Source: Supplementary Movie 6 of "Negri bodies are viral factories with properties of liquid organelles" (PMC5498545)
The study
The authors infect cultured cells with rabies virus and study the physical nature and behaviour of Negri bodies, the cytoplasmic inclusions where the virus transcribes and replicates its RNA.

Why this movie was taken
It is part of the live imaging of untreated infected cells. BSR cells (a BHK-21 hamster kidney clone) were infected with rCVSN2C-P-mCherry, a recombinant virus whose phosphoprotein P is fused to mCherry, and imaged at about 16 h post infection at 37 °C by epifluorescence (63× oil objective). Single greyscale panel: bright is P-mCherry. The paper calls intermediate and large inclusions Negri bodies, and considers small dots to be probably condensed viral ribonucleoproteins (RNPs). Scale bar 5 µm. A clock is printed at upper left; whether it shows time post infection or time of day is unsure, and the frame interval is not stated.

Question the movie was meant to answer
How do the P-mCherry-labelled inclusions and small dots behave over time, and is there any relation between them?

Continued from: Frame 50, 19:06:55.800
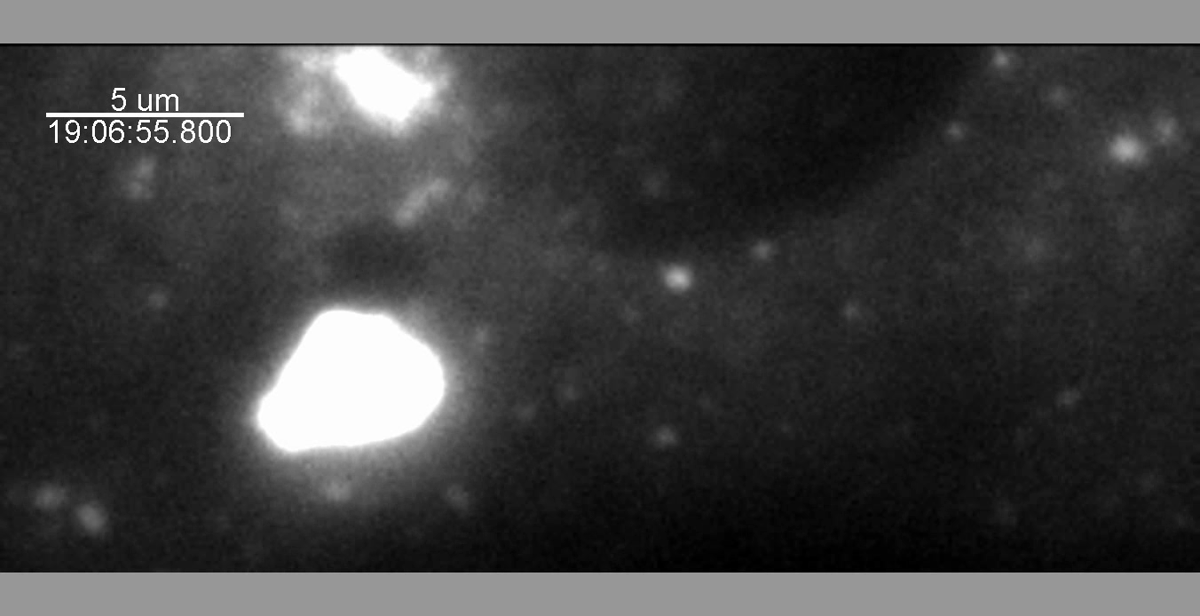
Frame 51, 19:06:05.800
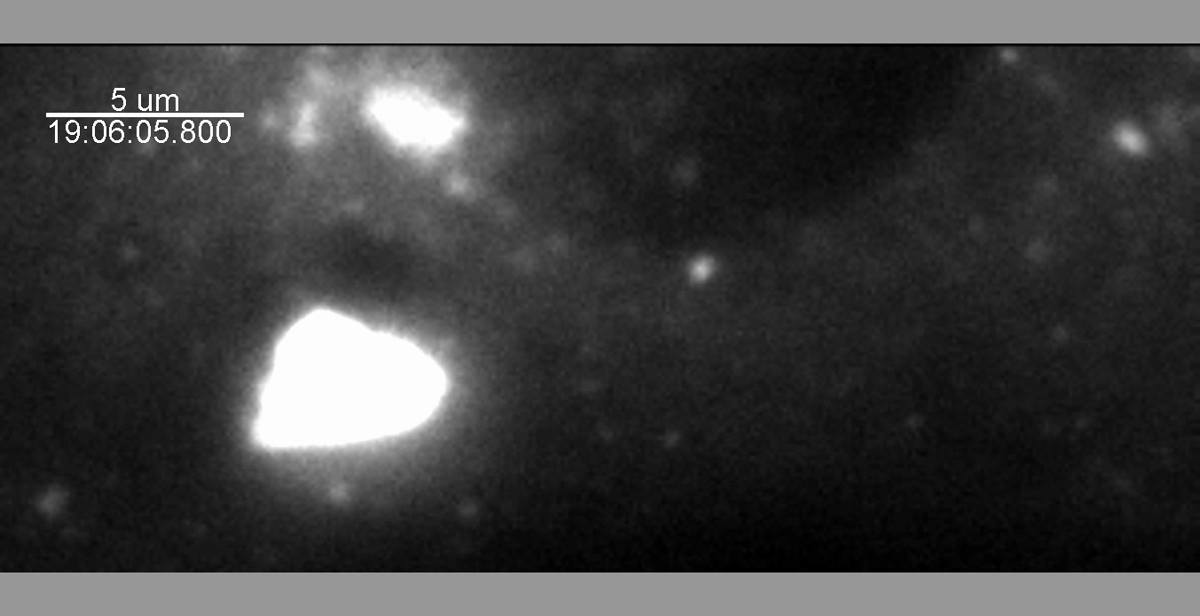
The clock has jumped back to 19:06:05.800, so the recording has restarted: the system did not reverse, and the reappearing dots and pointed apex are not new events. Comparing this opening state with the end shows what 50 seconds changed.

The large Negri body kept its position and nearly its outline size while its pointed apex flattened, as expected of a deformable body held in place by its surroundings. The P-poor patch is present at both times, consistent with a lasting obstacle. The smaller inclusion moved by about 1 µm, but much of that was sideways: its nearest gap to the large body widened only from about 4.6 to 4.9 µm, with part of it now cut off by the field edge. The two were not fusing.

At the start, one dot lies beyond the corner that later released material; at the end there are two, supporting real export of P-rich material, probably RNPs. Likewise, the second dot at the probable nuclear border is absent here, which fits division but also arrival. Saturation hides any P loss from the inclusion, and the motor remains inferred.

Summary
Rabies virus concentrates P and its partners in Negri bodies, and new RNPs must eventually leave them to seed other sites or be packaged into virions. P-mCherry shows where P gathers, not RNA synthesis. Over about 50 seconds, the large Negri body stayed in place while its edge yielded to local forces. One corner was drawn into a spike at 19:06:13.8 and an extension with a bead at 18.8; both retracted, and the corner was blunt by 22.8. At 30.8 a strand of about 1.4 µm emerged, and by 31.8 a separate dot, probably condensed RNPs, lay beyond a clear gap. The inclusion took in its stub by 33.8. The dot lay about 3.5 µm away by 36.8, slipped back, then resumed, ending beside another dot without fusing. At the opposite end, a nub at 31.8 was followed by a new bright dot at 32.8, a likely second release. The apex changed shape beside a P-poor patch. This suits a soft, probably liquid-like body under intermittent pulls, but motors and microtubules are unlabelled. The later return to 05.8 is a replay.

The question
The movie answers partly. It shows a relation in one direction: the large Negri body can give rise to a small dot. The best evidence is the sequence 29.8 (blunt corner), 30.8 (attached strand) and 31.8 (detached dot), with two dots beyond that corner at 36.8 and 46.8 where there had been one at 05.8 and 24.8. A fast dot blurred during exposure is the main alternative. The second case (nub at 31.8, dot at 32.8) is likely but weaker, because no neck was caught and a dot also appeared near that end at 22.8 without any nub, then was lost by 24.8. Small dots mostly jitter, with occasional fast runs, near the inclusion (44.8 to 46.8) and far from it (26.8 to 27.8). No dot was clearly seen joining the inclusion, and the two inclusions did not fuse. One clear and one likely release cannot give a frequency, and P-mCherry alone cannot prove that the dots contain RNPs.

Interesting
1. The Negri body was pulled repeatedly at one corner, and two extensions retracted before one detached. Release may require a pull strong enough to overcome surface tension, or RNPs that have become poorly soluble in the P-rich phase, as proposed from purified nucleocapsids being excluded from P droplets (PMC9767369). Repetition: fairly sure; mechanism: low confidence. In the study's nocodazole recording the small dots hardly move, but the drug was present from before infection, so it does not test the pull itself. Image labelled microtubules quickly, and compare brief nocodazole or dynein and kinesin inhibition.

2. A dot at the probable nuclear border gave a curved strand at 54.8, then two dots at 55.8. It had brightened at about 49.8 and fell back to near its earlier level, so a small dot may have joined or overlapped it and moved on; alternatively, small dots may hold several RNPs and divide. Low confidence in division, since a passing dot could mimic it. Use faster imaging, with N co-labelled live and genomic RNA counted by single-molecule FISH after fixation.

3. The P-poor patch persisted while the facing apex changed: broad at 28.8, pointed again by 38.8, flattened from 41.8 and briefly peaked at 52.8. An organelle may press on the inclusion and shape it, but the apex can also peak with the patch still there. Moderate confidence in the association, low in contact, as focus could contribute. Label ER, mitochondria and lipid droplets, and image in three dimensions at lower exposure.

